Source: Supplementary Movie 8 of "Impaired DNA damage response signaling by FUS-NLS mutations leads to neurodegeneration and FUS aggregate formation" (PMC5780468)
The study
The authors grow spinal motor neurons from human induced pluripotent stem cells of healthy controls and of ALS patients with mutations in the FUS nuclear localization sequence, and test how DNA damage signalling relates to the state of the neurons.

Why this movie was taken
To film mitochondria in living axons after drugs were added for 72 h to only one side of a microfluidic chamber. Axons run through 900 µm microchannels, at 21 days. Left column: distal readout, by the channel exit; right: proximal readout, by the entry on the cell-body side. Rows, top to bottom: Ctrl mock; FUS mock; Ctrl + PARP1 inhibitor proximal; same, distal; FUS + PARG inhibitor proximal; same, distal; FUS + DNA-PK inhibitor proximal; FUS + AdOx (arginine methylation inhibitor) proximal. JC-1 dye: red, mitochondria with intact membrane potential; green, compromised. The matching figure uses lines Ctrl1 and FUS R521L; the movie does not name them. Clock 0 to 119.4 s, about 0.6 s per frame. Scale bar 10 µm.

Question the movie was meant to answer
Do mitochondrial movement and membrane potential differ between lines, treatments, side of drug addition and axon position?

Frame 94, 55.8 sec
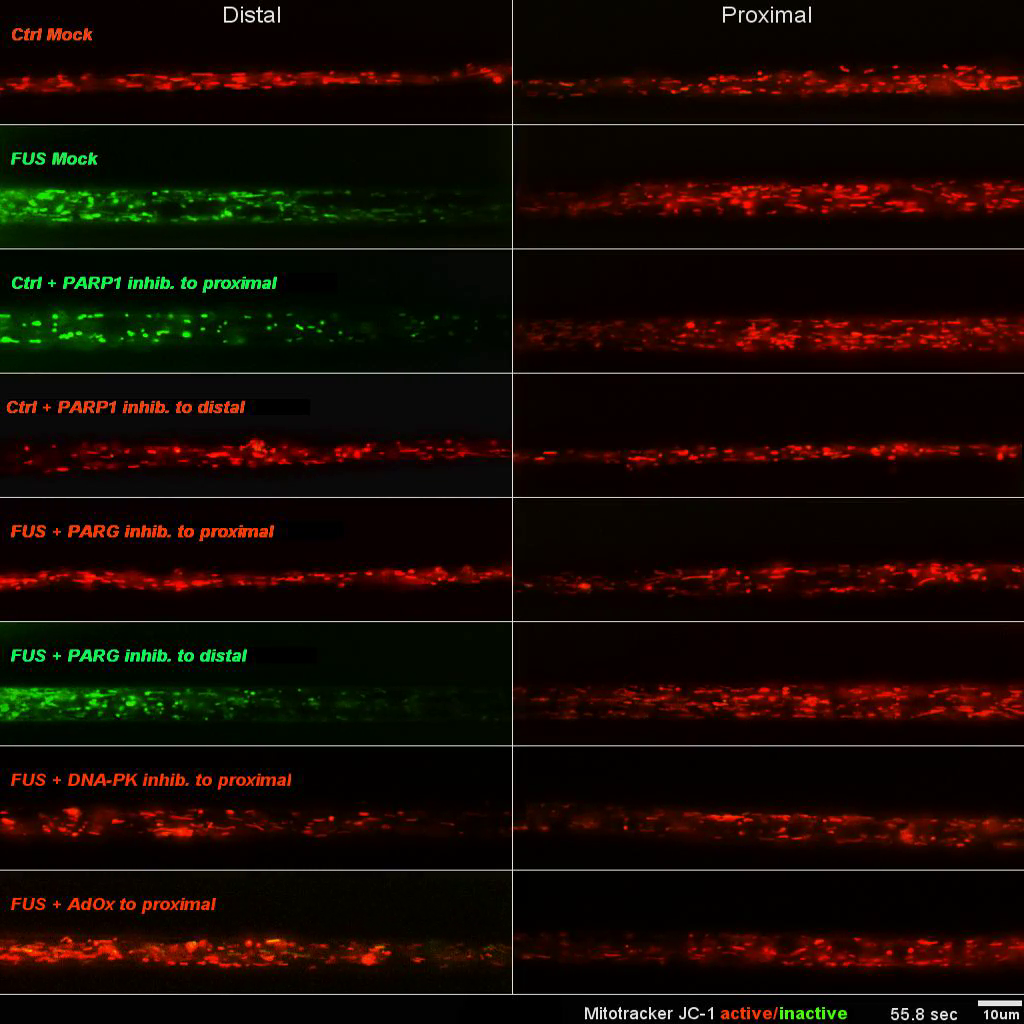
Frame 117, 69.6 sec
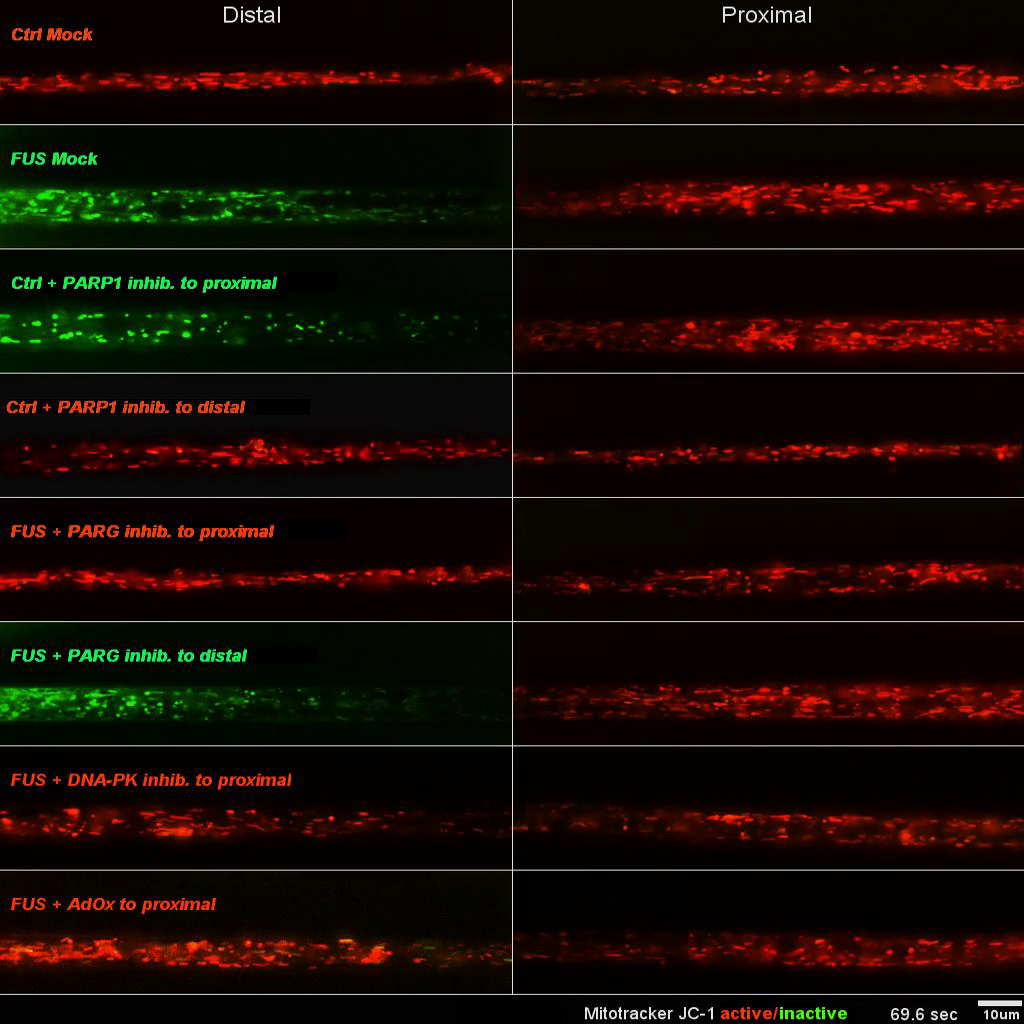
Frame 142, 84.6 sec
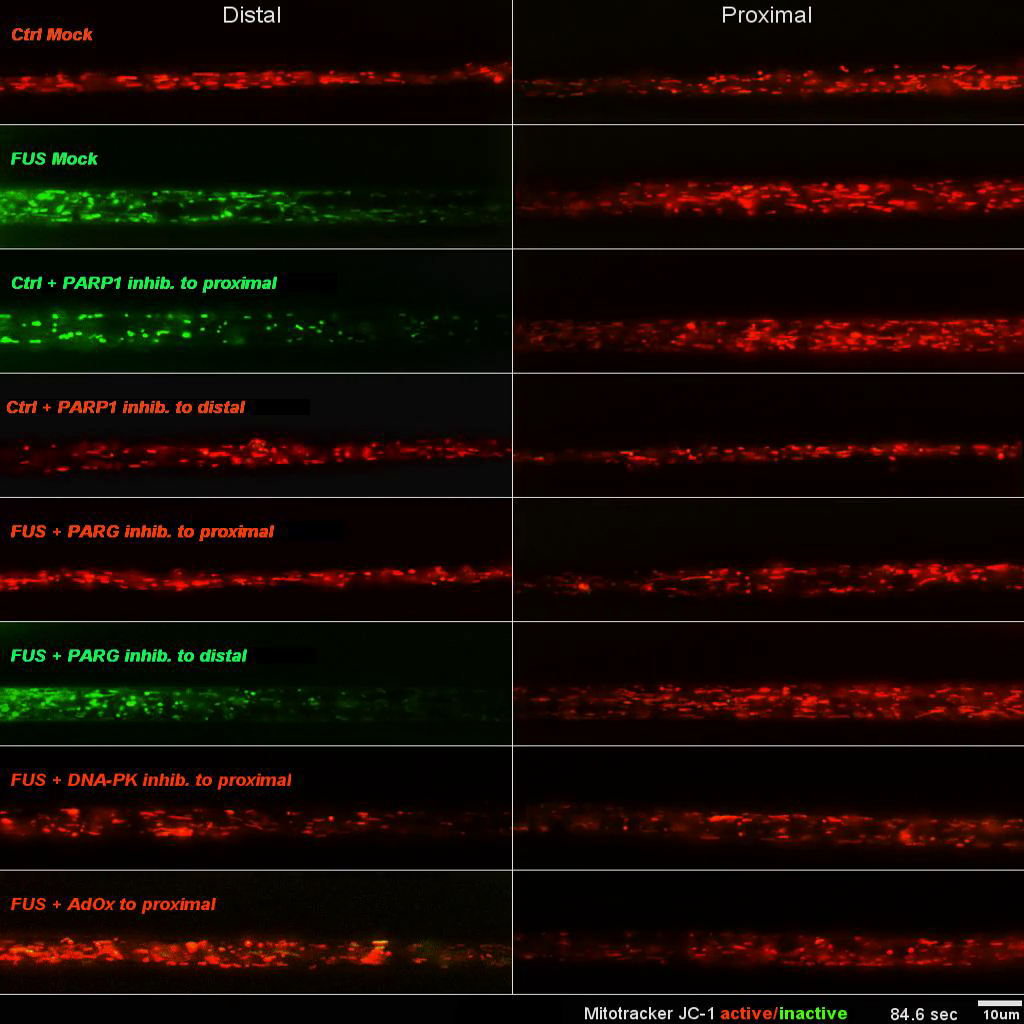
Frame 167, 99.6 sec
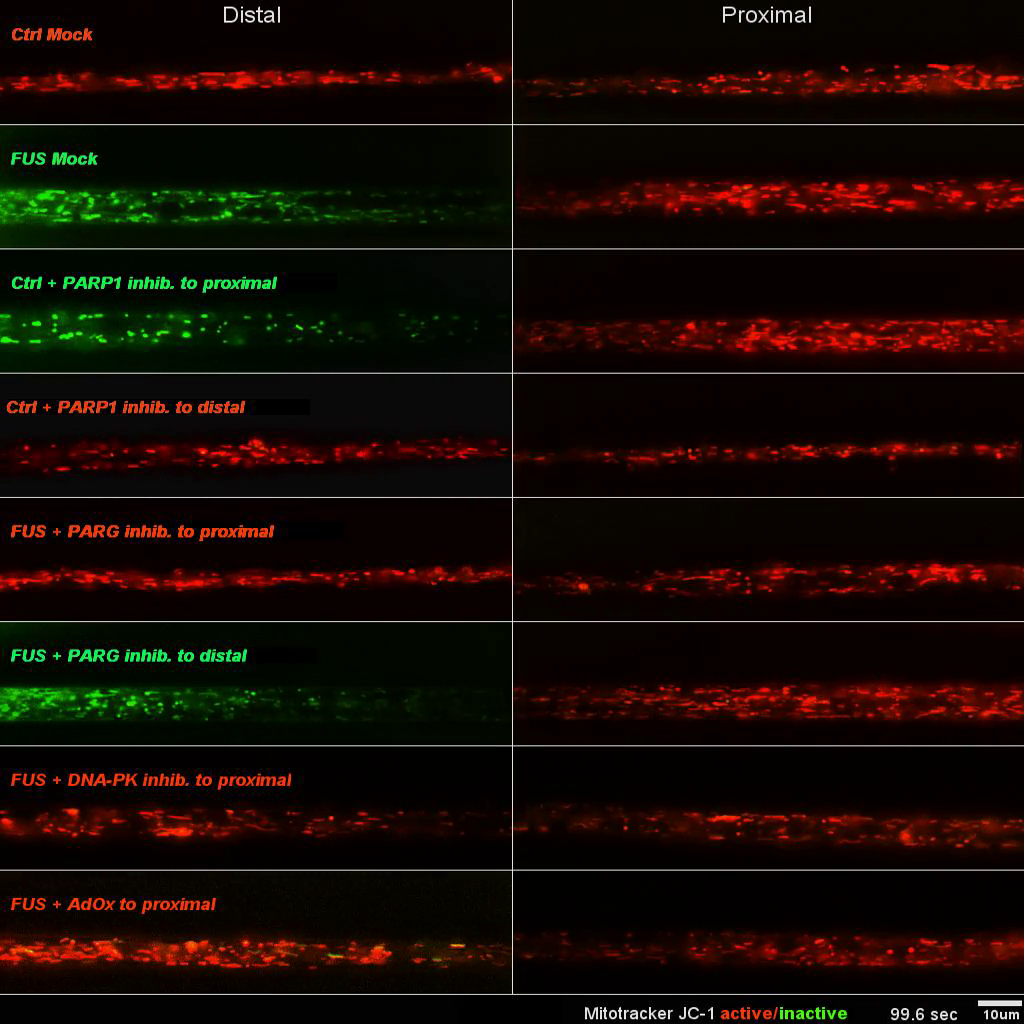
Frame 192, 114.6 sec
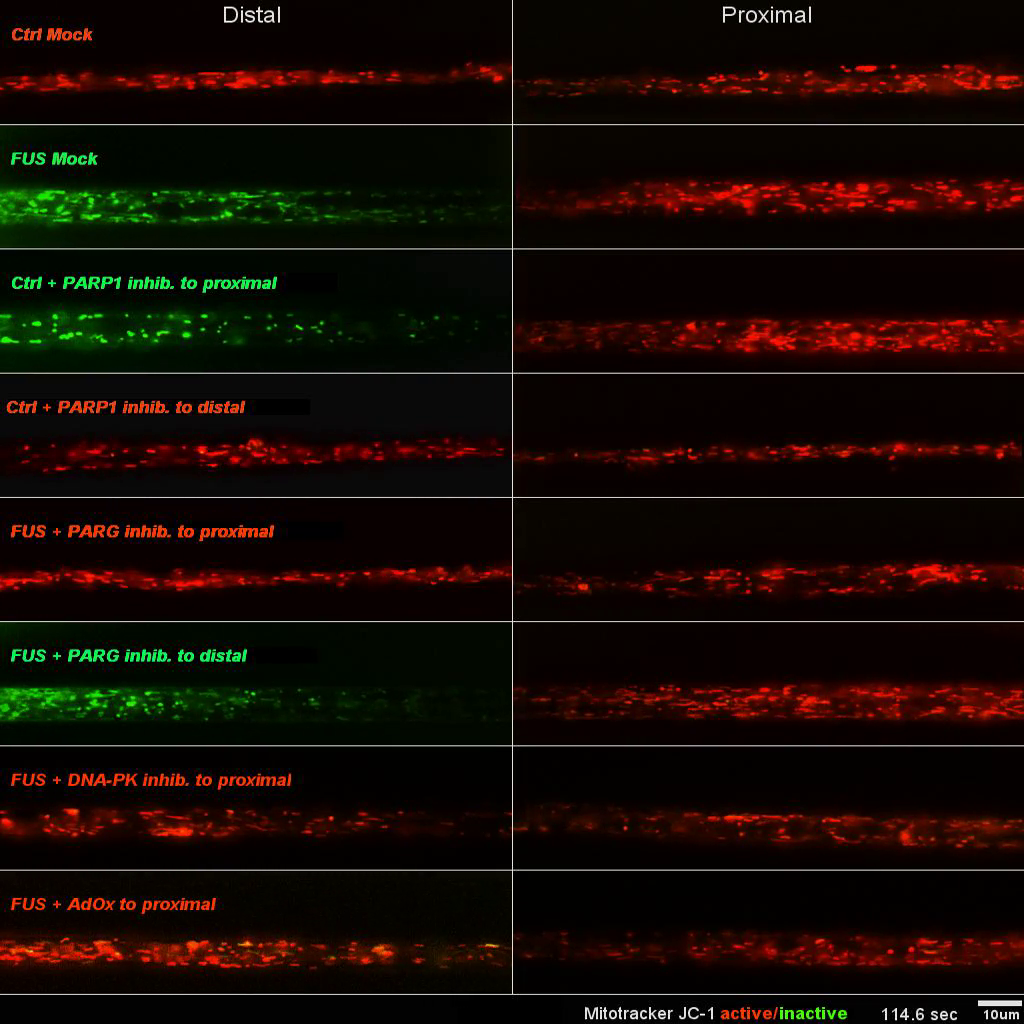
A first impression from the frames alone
A mixed-signal mitochondrion moves toward the soma in non-FUS axons. Frames: from about 71 s a rod with visible monomeric JC-1 signal appears at the distal-side end of this otherwise aggregate-dominated bundle. It seems to pause near 75-78 s and then shifts toward the soma, very roughly 10 µm by about 85 s (a contact-sheet estimate), before merging into a docked group. The notes treat the mixed-signal retrograde runner as a feature of AdOx-treated FUS axons. A similar object in control axons would make it ordinary traffic, not a sign of incomplete rescue. Inference: it may be a partly depolarised organelle returning from the distal axon, but low dye load or small size could also leave JC-1 monomeric.

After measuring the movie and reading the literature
Ordinary mitochondrion moves toward the control cell body
In control (non-ALS) axons given a PARP1 blocker at their far ends, one mostly red, faintly green mitochondrion travels about 30 µm toward the cell body; similar tints appear in 11 of 27 moving tracks in untreated controls, in both directions, so the tint alone does not mark direction or drug.

JC-1 glows red where it aggregates in well-polarised mitochondria and green where it stays monomeric, so a partly green organelle heading home could be a damaged one being recalled. The first reader saw one in control axons given a PARP1 inhibitor distally, and suggested it would make a similar runner in drug-rescued FUS axons ordinary. The decisive test, raw two-channel ratios with organelle markers, cannot be run on this compressed video.

The object is real (n = 1). A kymograph shows one unbroken track. A rod 2.5-3 µm long enters at 47-50 s, not 71 s, pauses twice and stops at about 93 s after 29.6 µm of tracked travel at 0.76 µm/s. Rightward is toward the soma if the movie follows Fig. 2a.

The green is weak. Core colour is 173 red, 27 green, 15 blue. Because simulated compression adds equal green and blue, I used green minus blue: about 14 moving, 16 paused, with under half a pixel between the channel centres. Matched static patches have a median of 3.3; 8.5% reach the rod, as do 2 of 39 persistent static objects. Brightness and sharpness do not remove the excess.

My first comparison picked movers by their green, so I repeated it selecting on red alone. In untreated control, 11 of 27 tracks reach 10 units: 2 of 11 rightward, 9 of 16 leftward. Thus the tint needs neither drug nor soma-directed travel, but most movers lack it. Against this reading, in the rod's own panel tint is in 2 of 6 rightward and 0 of 6 leftward objects, too few to decide. In Movie 4, none of 15 readable tracks in control axons with distal etoposide stands out.

The link to the AdOx runner is not shown. That runner is about five times greener in display units, with a similar threefold excess over its own greener neighbours, but lies at the 99th-100th percentile of them while the rod lies near the 80th.

Supplementary Figs 3-5 plot this very condition: pooled JC-1 ratio about 15 and motility like mock in three control lines. The rod's speed and displacement fit there. The paper does not resolve single runners or direction in the passages read, and its JC-1 ratio uses the first frame only. The nearest paper opened found no significant dependence of potential on direction by TMRE and notes older studies disagree. This is most likely ordinary traffic; depolarisation is untested, and only one example is added.

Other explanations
(a) Partly depolarised organelle returning from the distal axon (about 12%). For: retrograde, greener than most neighbours, 2 of 6 versus 0 of 6 in its panel. Against: strong red, no clear colour trend along the path, control tint mostly leftward (9 of 16 versus 2 of 11). Not testable without raw ratios.
(b) Low dye load or small size leaving JC-1 monomeric (about 10%). Against: 2.5-3 µm long and brightly red. Dye load was not testable.
(c) Channel-timing offset: rejected as the source of green.
(d) Chroma compression only: unlikely; simulation gives G = B, but the simulation is simplified.
(e) Lysosomal autofluorescence: unlikely for a strongly red rod; no marker.
(f) Bleed-through: 488 nm excitation with switched 527/30 and 605/65 filters. Constant bleed-through should scale with red; matched static objects are less green, so it is not the whole signal.
(g) Different objects in turn: rejected.

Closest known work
PMC5813116 (opened) is nearest: by TMRE, 33 retrograde, 78 stationary and 27 anterograde mitochondria; retrograde ones relatively depolarised but not significantly, no dependence on direction or velocity. Same question and much the same answer; differs in dye and cells. It summarises Miller and Sheetz 2004 (most low-potential mitochondria go retrograde) and a study finding no correlation (Verburg and Hollenbeck 2008 in its references); neither original opened.
PMC6566064 (opened): review stating low-potential mitochondria go toward the cell body.
PMC4865487 (abstract only): retrograde mitochondria from axon ends do not reach the soma. PMC7896009 (abstract only): retrograde transport in zebrafish.
Left as new: only one example rod in PARP1-inhibited human control axons; no new principle.

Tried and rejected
My first mover comparison used tracks picked from green kymographs and was biased toward tinted objects; it is replaced by red-only tracking, which recovered both known runners in the panel but split the rod in two. An automatic classifier gave inconsistent signs and was dropped. Docked values in a check were dropped because the centroid drifted after frame 153. 
AdOx comparison: the rightward AdOx runner has G-B 72.5 (ratio 0.34) against 13.4 (0.07) for the rod; its static neighbours are also greener (23.2 versus 4.0), so relative excess is about threefold in both. By percentile the AdOx segments reach 0.99-1.00, the rod 0.79-0.84, which speaks against calling them equivalent. In AdOx distal, tint above the 90th percentile occurs in 6 of 11 leftward tracks as well as 4 of 13 rightward, so there too it is not confined to the retrograde runner.

